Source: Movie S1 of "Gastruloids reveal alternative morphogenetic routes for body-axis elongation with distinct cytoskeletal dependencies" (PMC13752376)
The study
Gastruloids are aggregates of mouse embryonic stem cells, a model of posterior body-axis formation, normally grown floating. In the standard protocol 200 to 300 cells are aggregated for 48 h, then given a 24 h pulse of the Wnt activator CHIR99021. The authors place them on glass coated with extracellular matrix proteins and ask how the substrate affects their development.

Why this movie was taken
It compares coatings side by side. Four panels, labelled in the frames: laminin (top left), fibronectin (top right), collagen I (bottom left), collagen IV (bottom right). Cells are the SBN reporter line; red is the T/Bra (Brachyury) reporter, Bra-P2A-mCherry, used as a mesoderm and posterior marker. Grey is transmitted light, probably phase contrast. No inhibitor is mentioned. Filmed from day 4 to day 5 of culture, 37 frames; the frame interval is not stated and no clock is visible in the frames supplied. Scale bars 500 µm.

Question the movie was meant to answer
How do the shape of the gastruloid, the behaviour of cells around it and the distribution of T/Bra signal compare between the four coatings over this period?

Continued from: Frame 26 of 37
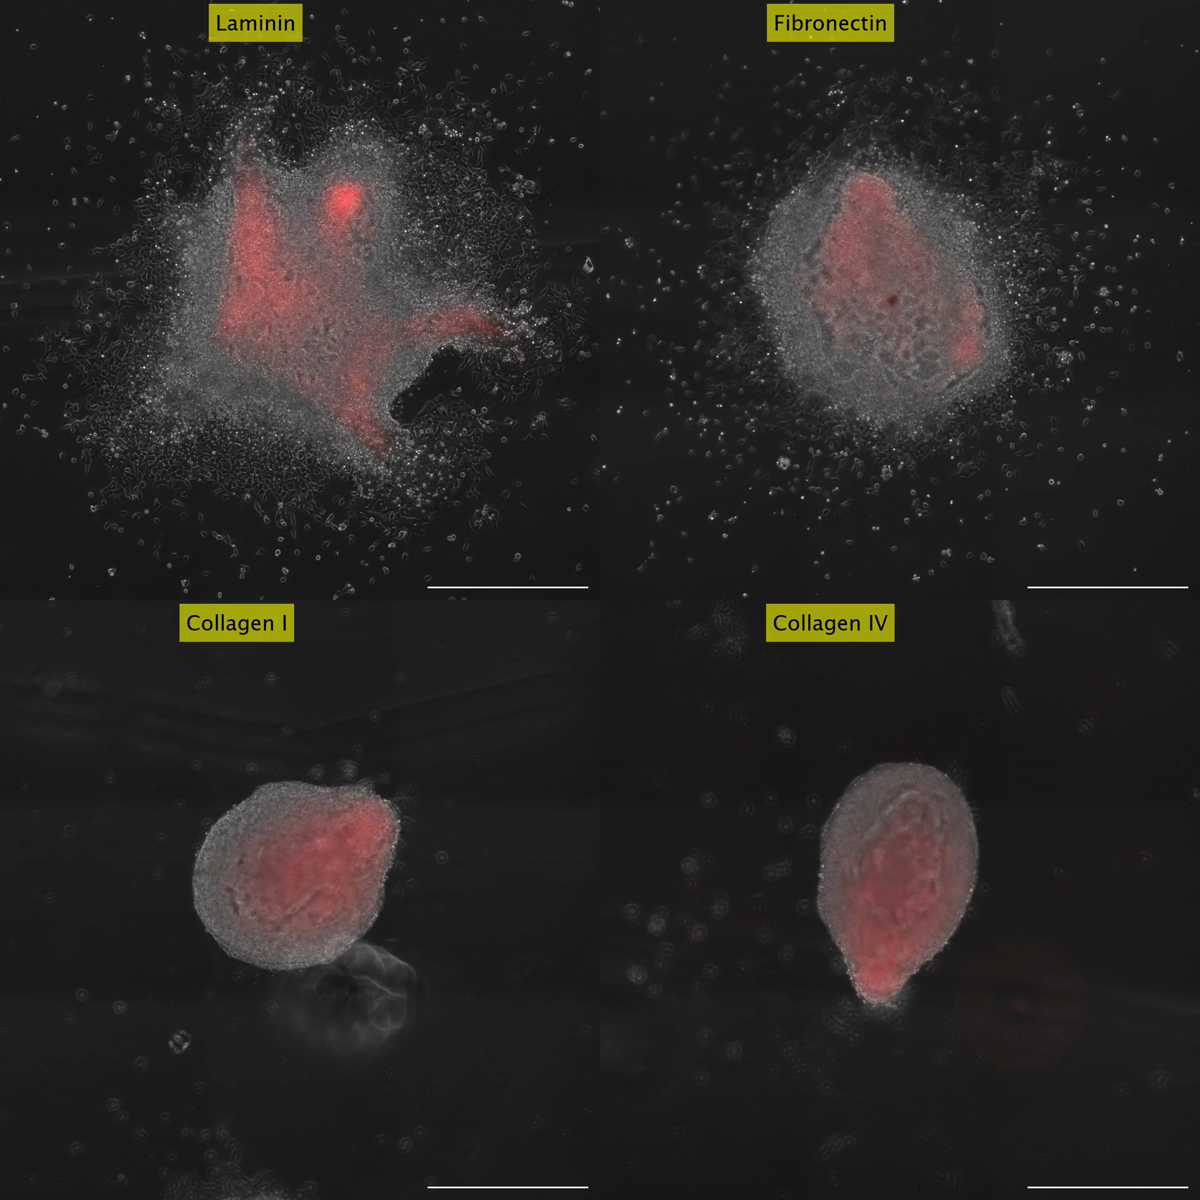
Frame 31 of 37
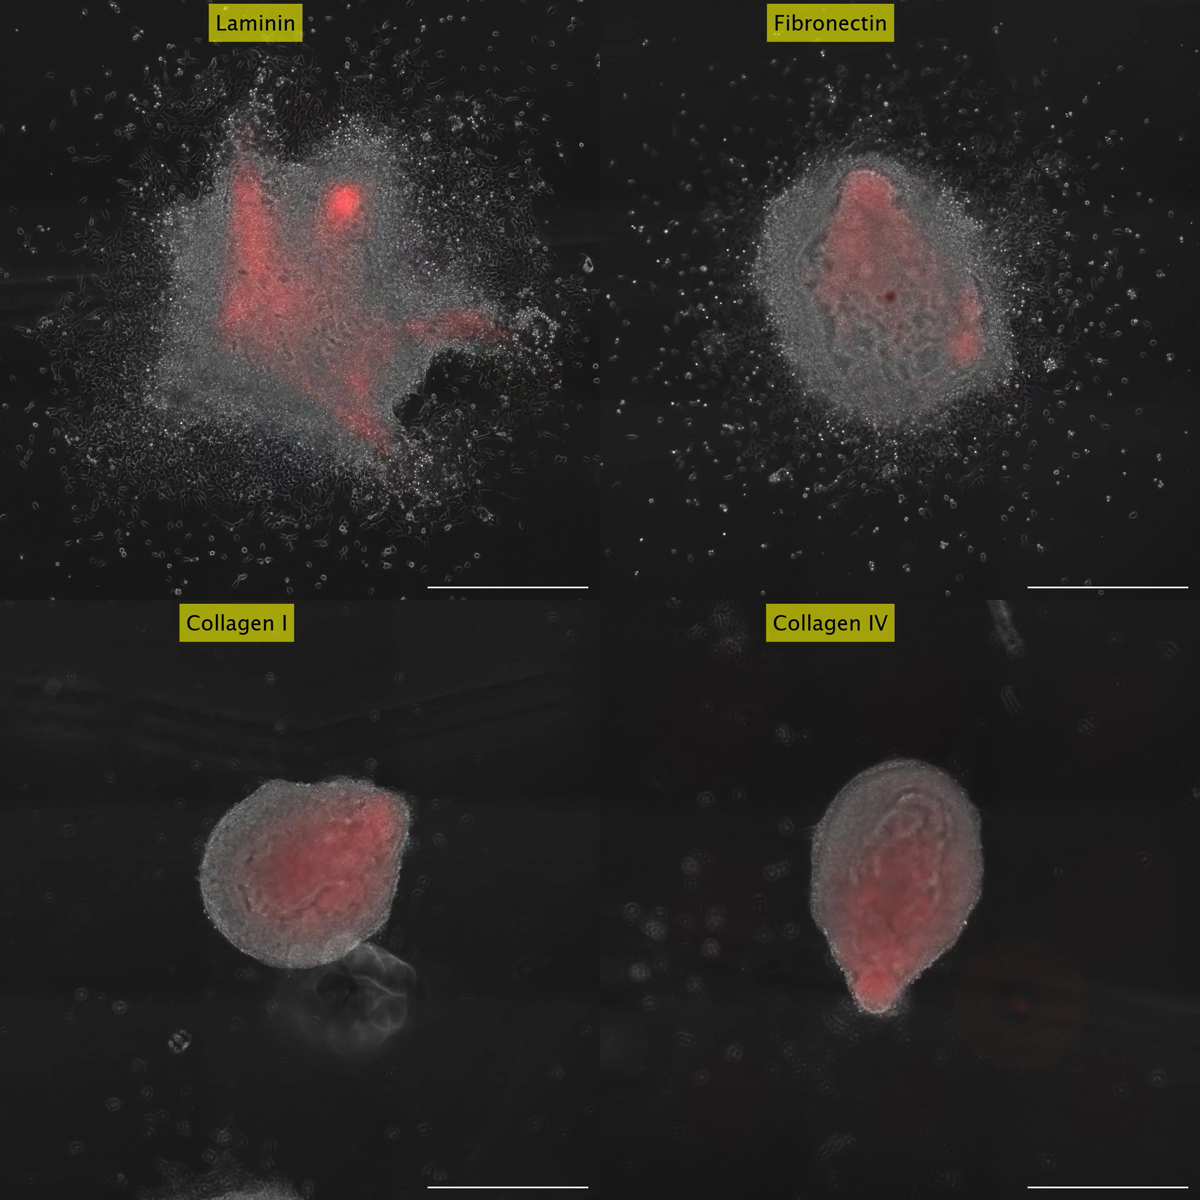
T/Bra tissue on collagen IV is now driving the elongation. The gastruloid gains roughly 40 µm in length, nearly all from advance of the T/Bra-rich nub, and a similar amount in width. The nub rounds up at the narrow pole, while T/Bra occupies a shrinking share of the body, supporting a localised outgrowth, though still a short one. The collagen I gastruloid again shifts nearly 30 µm toward its T/Bra pole with little net lengthening, and its concave flank partly straightens, so that dip is not deepening into a tailbud-like neck.

On laminin, the dense tissue continues to spread outward and into the recess beside the lateral lobe. The largest T/Bra domain narrows into a rod and its bright front moves outward by about 45 µm. The grey texture of the tissue drifts the same way, so T/Bra cells are probably carried or moving outward, and not simply switching reporter on at the edge. The compact patch brightens a little more, fitting local T/Bra maintenance or cell sorting.

Fibronectin tissue enlarges only slightly at its rim. The T/Bra nub brightens by nearly a fifth and advances about 20 µm, and the edge patch strengthens along the margin, while T/Bra in the core falls. T/Bra is therefore concentrating at these two sites, but neither projects beyond the T/Bra-poor rim.

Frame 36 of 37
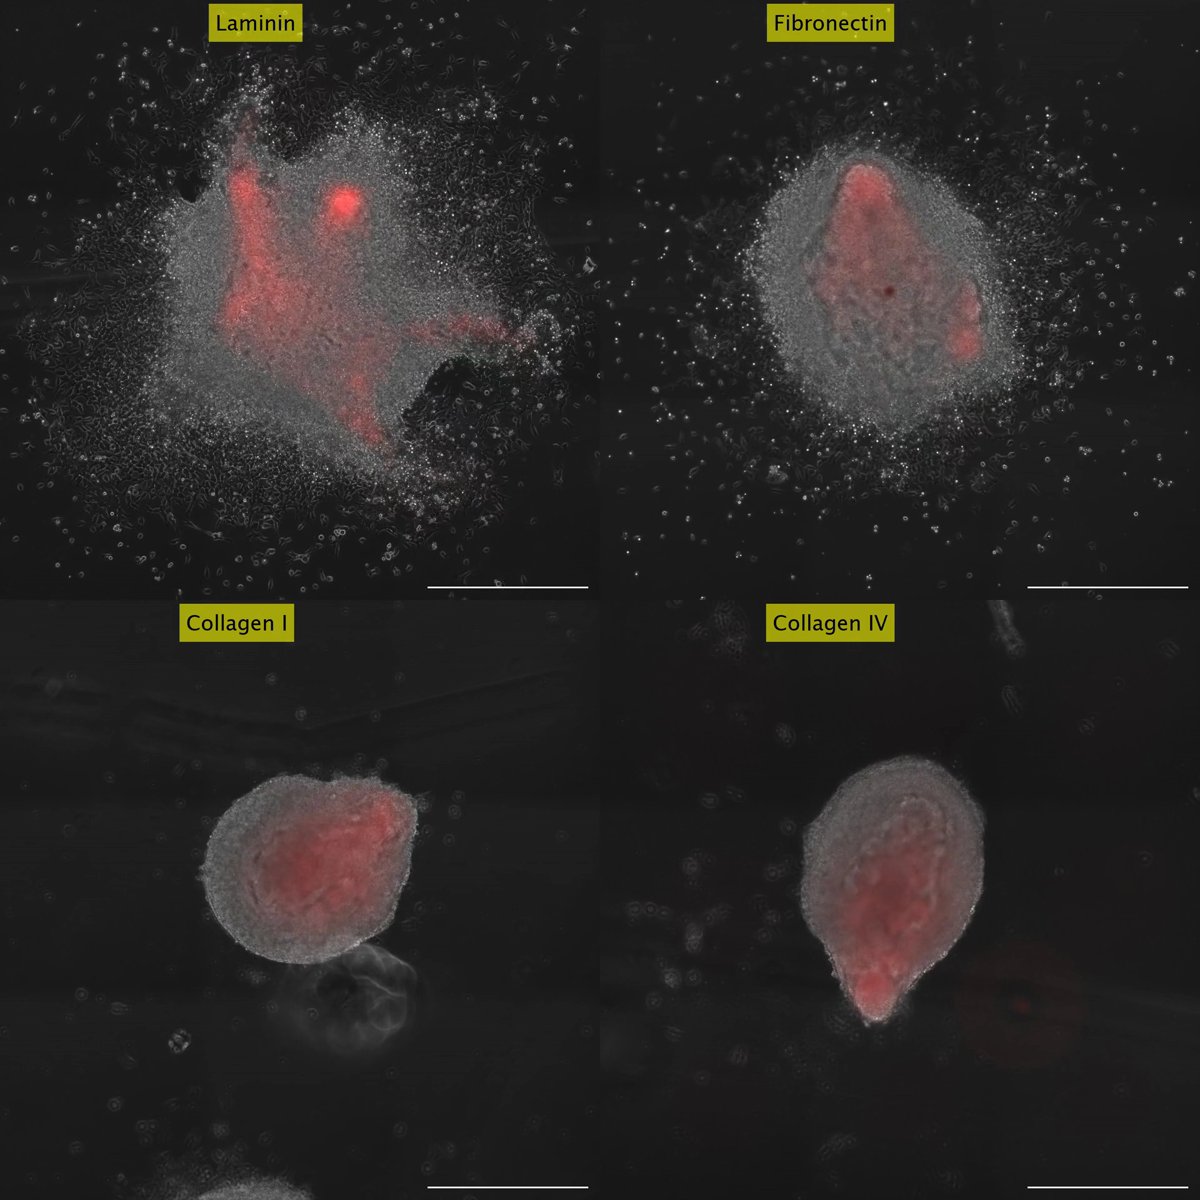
T/Bra cells keep their organisation on all four coatings, and only on collagen IV does one pole lengthen a whole, cohesive gastruloid. Its T/Bra-rich nub advances by roughly 25 µm while the opposite end stays put, and the flanks remain drawn in above it. The nub also becomes more conical and the body widens by nearly 40 µm, so this is modest posterior outgrowth, well short of a long tailbud-like axis.

The collagen I gastruloid moves another 15 to 25 µm toward its T/Bra pole, again with little lengthening. A shallow dent behind the pole returns, so a slight division between pole and body keeps recurring without becoming an outgrowth.

On laminin, the rod-shaped T/Bra domain extends outward by about 35 µm more and brightens at its leading end, with a faint T/Bra trail among round cells ahead of it. The compact patch rounds up, fitting sorting or local T/Bra maintenance. Tissue fills more of the recess beside the lateral lobe. Beside the rod a notch becomes cell-free; the dense edge at its base has barely moved, so it probably forms because tissue on both sides advances and loose cells leave the corner, not because the sheet retracts. On fibronectin, the rim spreads by up to about 30 µm and the T/Bra nub advances with it. T/Bra strengthens by about a quarter in the nub and weakens in the core, still without protrusion beyond the rim.

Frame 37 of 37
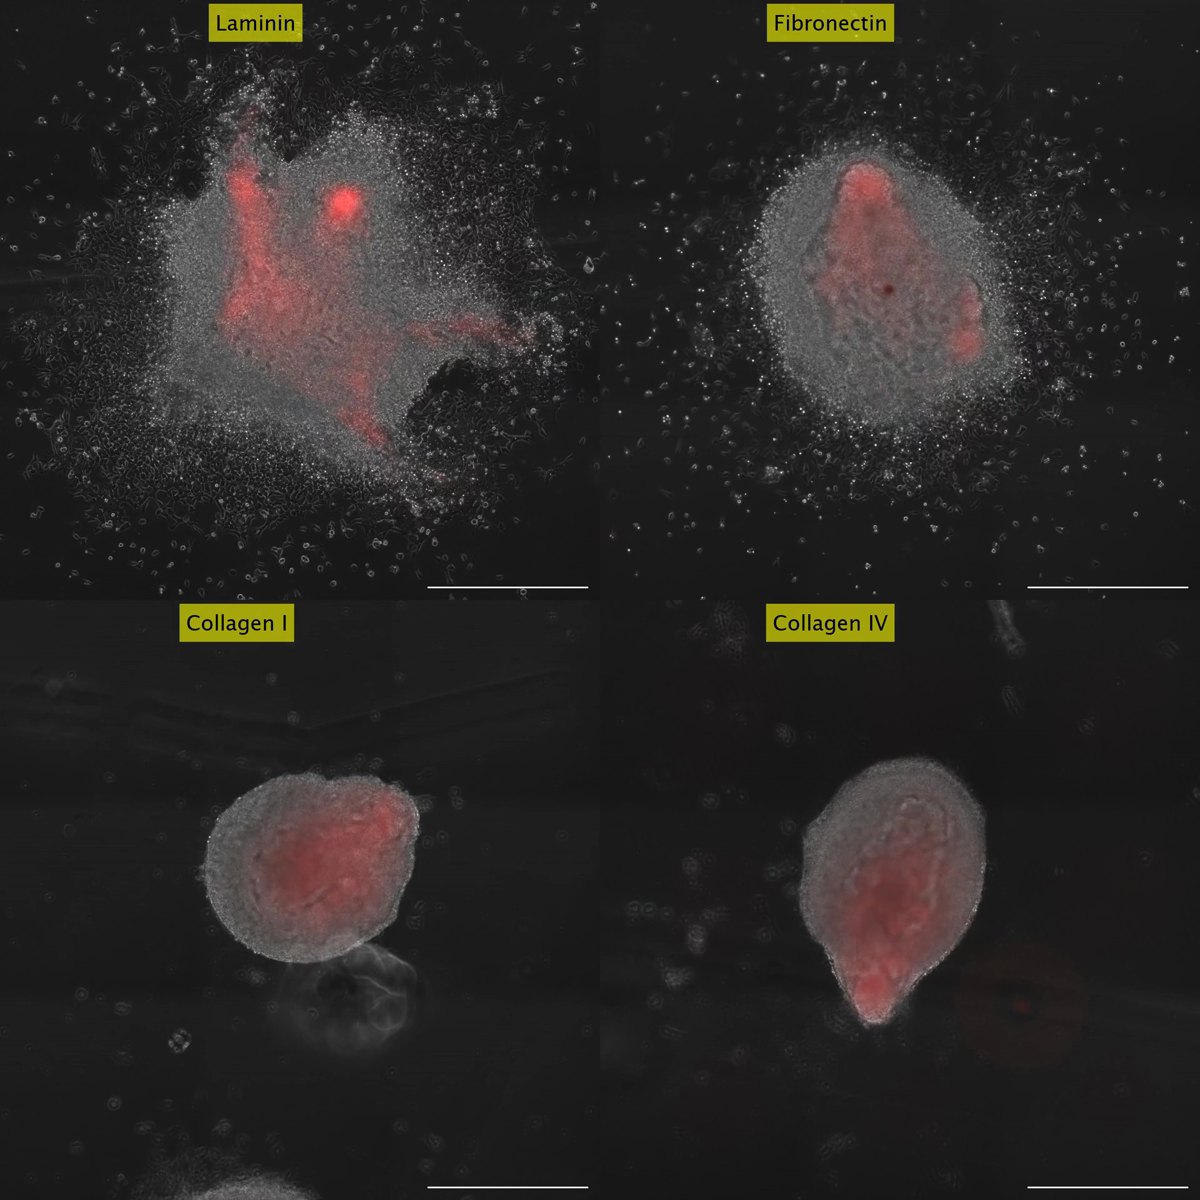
None of the four gastruloids changes its organisation over this single-frame step. On laminin, individual halo cells shift position while the T/Bra domains stay almost where they were, so cell migration is faster than remodelling of the dense tissue. The marginal notch is still there, but its edge is less sharp, with cells again near the corner, so it is probably an unstable gap between advancing tissues.

By day 5, laminin and fibronectin gastruloids have spread and shed T/Bra-poor cells, yet T/Bra persists in the core: several separate domains on laminin, one drawn out into a rod, and a nub plus edge patch on fibronectin. Adhesion therefore appears to divert T/Bra-poor cells into spreading without abolishing T/Bra pattern. On laminin it is even compatible with outward growth of T/Bra domains, but at several sites and not as a single axis. Both collagen gastruloids remain cohesive with one T/Bra-rich pole, a short cone on collagen IV and a blunt end on collagen I. Weak integrin engagement with collagen could explain this, but the movie does not test it, and one gastruloid per coating cannot separate collagen types from ordinary variation.

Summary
Gastruloids balance cohesion between cells against adhesion to the substrate, while cells that have responded to Wnt sort or sustain T/Bra into posterior-like domains. No clock is shown, so timing is by frame across day 4 to 5. By frame 1, laminin and fibronectin gastruloids had already spread and shed T/Bra-poor cells, whereas both collagen gastruloids were compact with T/Bra biased to one end. On every coating the tissue then expanded, while the area marked by T/Bra changed little, so most of the added tissue was T/Bra-poor. Dense laminin tissue spread furthest, from about 0.56 to 0.94 mm², against 0.42 to 0.60 mm² on fibronectin. On laminin the largest T/Bra domain narrowed into a rod whose front moved outward by 150 to 200 µm, and the T/Bra-positive lateral lobe lengthened by about 100 µm as its signal fell. On fibronectin T/Bra concentrated into a nub and an edge patch inside a T/Bra-poor rim, and the nub more than doubled in brightness. The collagen I gastruloid broadened until about frame 16, briefly put out a fringe of cells, and moved toward its T/Bra pole from about frame 11. The collagen IV gastruloid grew first at its T/Bra-poor end; its T/Bra-rich tip stayed put until about frame 21, then advanced nearly 90 µm as a short cone. Over the whole movie it went from roughly 600 × 370 to 810 × 580 µm, so it still became relatively rounder.

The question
Partly answered. Laminin gives a spreading, irregular sheet with a dense halo of partly elongated cells and several T/Bra domains, some growing outward (frames 1, 21, 37). Fibronectin gives a rounder sheet with a scattered halo and T/Bra in a central zone that fades as the nub and edge patch strengthen (frames 11, 21, 37). Collagen I and IV keep gastruloids cohesive, without a migratory halo and with one T/Bra-rich pole: blunt on collagen I, conical on collagen IV (frames 1, 31, 37). The contrast between the two groups is clear for these examples, and fits other work in which mouse embryonic stem cells without LIF attached to laminin and fibronectin but at first poorly to both collagens [PMC4348401]. Differences within each group are uncertain with one gastruloid per coating. The movie misses initial attachment, has no floating control, and does not test integrins.

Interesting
1. The compact T/Bra patch on laminin doubles in peak brightness without spreading, while signal around it stays level or falls slightly (frames 1, 21, 37). It could be a local signalling niche or sorted T/Bra cells. The brightening is clear, the cause uncertain, and thickening could add brightness. Confocal tracking of mosaic nuclear labels with a Wnt reporter would separate sorting from local T/Bra maintenance.

2. The collagen gastruloids develop curved internal contours and a growing T/Bra-poor outer zone (frames 11 to 37). These could be an inner epithelium or lumen, perhaps endoderm-like; in floating gastruloids, islands of E-cadherin cells form an endoderm-like core flanked by T/Bra cells at the tip [PMC9033300]. I have low confidence, because focus or folding could produce the contours. Optical sections stained for E-cadherin, SOX17, aPKC and laminin would test this.

3. The collagen I gastruloid shifts toward its T/Bra pole by over 100 µm at its trailing end and about 150 µm at its leading end (frames 11 to 37). An object beside it stays still, so the stage did not drift. Weak, polarised traction could move it, but so could passive drift of a loosely held aggregate, asymmetric growth or contact with that object. The displacement is clear, the mechanism a guess. Replicates with substrate beads, traction microscopy and integrin or myosin inhibition would distinguish these.

